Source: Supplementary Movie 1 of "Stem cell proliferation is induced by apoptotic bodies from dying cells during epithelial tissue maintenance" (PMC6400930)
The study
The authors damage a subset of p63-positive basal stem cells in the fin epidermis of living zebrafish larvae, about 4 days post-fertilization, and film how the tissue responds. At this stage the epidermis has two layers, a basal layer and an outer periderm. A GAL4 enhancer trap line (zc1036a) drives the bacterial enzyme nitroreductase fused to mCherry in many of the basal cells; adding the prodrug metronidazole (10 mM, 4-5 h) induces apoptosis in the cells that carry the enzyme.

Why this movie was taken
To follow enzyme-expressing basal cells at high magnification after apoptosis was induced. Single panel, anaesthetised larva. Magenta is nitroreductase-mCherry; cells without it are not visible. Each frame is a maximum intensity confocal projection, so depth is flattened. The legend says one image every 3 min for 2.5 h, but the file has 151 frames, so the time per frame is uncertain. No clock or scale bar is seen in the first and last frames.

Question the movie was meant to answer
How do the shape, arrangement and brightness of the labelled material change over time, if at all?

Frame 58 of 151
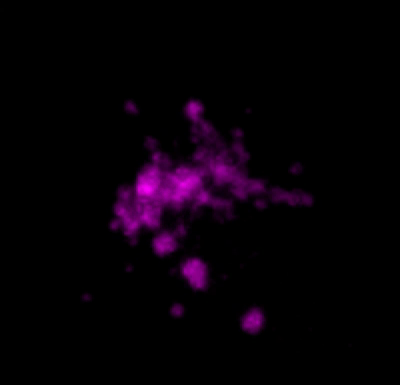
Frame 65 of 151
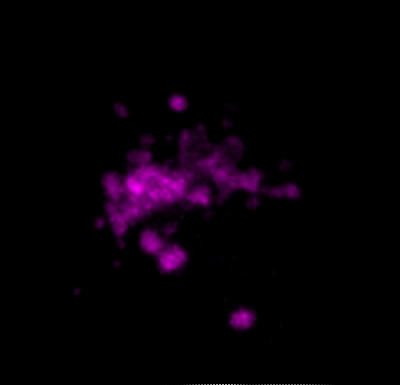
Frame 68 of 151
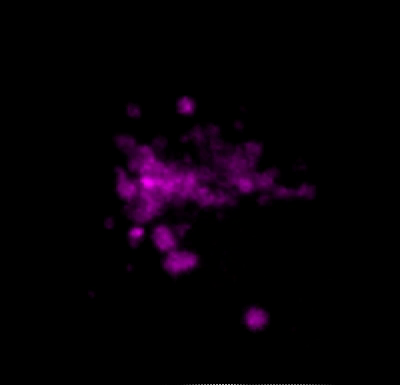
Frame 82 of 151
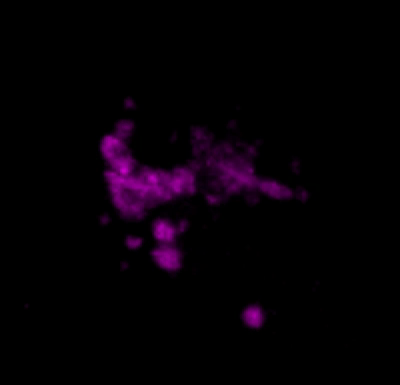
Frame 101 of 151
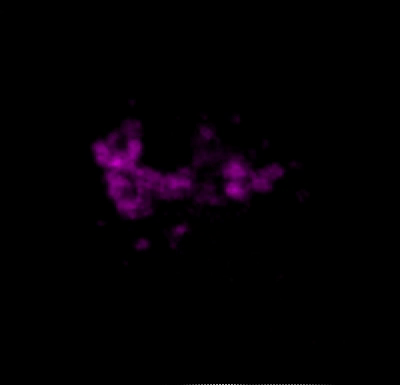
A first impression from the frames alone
Separated apoptotic bodies from one region of a cell are lost almost together. Seen: the distant body and the inner lower-lobe piece are present at frame 86 and gone by frame 91. My notes place both losses in the same step, at frame 89, and the outer piece goes at frame 92. The two lost together are far apart, while the outer piece touching the inner one survives that step. All three apparently came from the lower side of the same cell, but they were freed at different times (about frame 26 and frames 39-40). No bright halo or matching gain in the main bodies is seen. Known: apoptotic bodies can rupture and release soluble contents. Inference: sibling bodies may share a lysis clock set by the parent's death programme rather than by when each was shed, or they may meet a shared tissue-level trigger. They could also lie at a common depth that left the confocal stack. Neither a shared clock nor that depth effect is explained by the background.

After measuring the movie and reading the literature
Large fragments of dying cells vanish abruptly
In one film, all four large pieces shed by dying fish skin cells went dark from one frame to the next while most small pieces faded slowly; three pieces from one region went within three frames, but a single case cannot show that their timing is linked.

First, what could not be tested: membrane rupture (no membrane marker), escape from the imaged depth (no raw stacks), and clustering among siblings (one set only). The cause is therefore inferred throughout.

When a basal stem cell of the larval fin dies, it sheds round fragments that neighbours can eat. Here three large fragments come off the lower side of a bright dying cell: one is thrown outward at about frame 26, and a lobe detaches at 36-39 and resolves into two touching pieces. At frame 89 the distant fragment falls from 38,574 to 46 units and the inner piece from 49,582 to 8,503, leaving a dim spot. The outer piece stays bright until 91 and is gone at 92. The first reader's observation is confirmed, including the frames.

An imaging fault is unlikely. Small bodies are unchanged across the same step, the image does not jump, no frame is repeated, and the fall in total signal roughly equals the two lost bodies. Nothing brightens around them.

Across this movie, all four large bodies went in one step, at 71, 89, 89 and 92. Of seven well-tracked small bodies only one did, at 60; the other six faded slowly. Abrupt loss is thus not the general fate. The plainest reading is sudden rupture of large bodies, diluting soluble mCherry within one frame. In Movie 2 a body seems to dim in one step and remain as a dark vacuole in a stem cell (Fig. 3c), so rupture might follow uptake; in Movie 1 the eater would be unlabelled.

The shared clock is not established. Random timing gives a same-frame pair among three siblings in 2-7% of simulations, and among five bodies in 9%. All three within three frames is rarer, 0.3-1.9%, which counts against pure coincidence, but the pattern was chosen after seeing it. Against a clock, lifetimes differ (about 63, 49 and 52 frames), the parent corpse does not rupture with them, and a small neighbour survives. A common trigger must explain why the touching piece was spared. No other movie offers a usable sibling set.

The main point was already noticed. In the published review file a referee asks whether the rapid loss of mCherry means lysis; the authors answer that it is striking and suggests degradation or lysis, but needs a membrane label. The figures and supplementary figures opened do not plot it. Rupture of apoptotic bodies is also studied in culture, under NINJ1 control. What is left is timing in one cell: a weak coincidence and a low score.

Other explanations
1. Shared timing among siblings (parent-set clock, or similar size and contents), about 15%. For: three losses in 3 frames after unequal lifetimes; the upper large body went at 71. Against: n=1 set; lifetimes 63, 49, 52 from release; the parent corpse does not lyse at 89; a small body beside the pair is unchanged; the touching outer piece survives 3 more frames.

2. Bodies leave the confocal stack, about 12%. For: projection, no raw stacks, and only large bodies affected in this window. Against: full brightness one frame before and 0.1% after, no dimming, neighbours unchanged, no image jump, and the touching outer piece is spared.

3. Bodies carried away intact by an unlabelled macrophage or fluid, about 12%. For: the distant body moved about 40 px in one frame at 26-27; more macrophages patrol after damage (Supplementary Fig. 4f). Against: no relocated bright body is seen; two distant bodies would have to go in one interval; the authors report macrophages take corpses of about 8.6 µm rather than apoptotic bodies.

4. A shared tissue-level trigger at 89, about 5%. Against: outer piece and small bodies spared.

5. Bleaching, illumination or file artefact, under 1%. Against: neighbours steady, no duplicate frames.

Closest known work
Nearest, opened: PMC6400930 with its review file. Same: rapid loss of mCherry from these bodies, read as possible lysis. Left as new: only the frame-by-frame timing (three losses in 3 frames) and the 4 of 4 large versus 1 of 7 small split, both from one movie.
PMC12401683 (opened, passages): NINJ1 regulates stability and content release of apoptotic bodies; 3-6 h stability in culture. Differs: cultured macrophages, no sibling timing.
PMC6288192 (opened, passages): gasdermin E does not set membrane permeabilisation in T cells and monocytes. Differs: cultured cells, no sibling bodies.
PMC8720079 (listing only): GSDME perforation in secondary necrosis.
PMC11581207 (listing only): phagolysosomes break down an engulfed corpse membrane in C. elegans; a possible mechanism if the bodies are already eaten.

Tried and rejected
Focus or illumination step at 88-89: not supported, small bodies unchanged, no image jump. Duplicate frames: none. Fading or swelling of the large bodies before loss: none. Halo or transfer to neighbours: none. My earlier claim that abrupt loss is the usual fate of bodies was tested and failed: 6 of 7 tracked small bodies fade slowly. The one-step loss detector found the losses at 60, 71, 89 and 92 but also gave early false hits where lobes moved or re-joined, and missed the inner piece beside its neighbour. Misplaced inner/outer seeds in a check were redone; the distant-body track in a check slid onto the corpse and was discarded. Searches for synchronous sibling lysis found nothing.

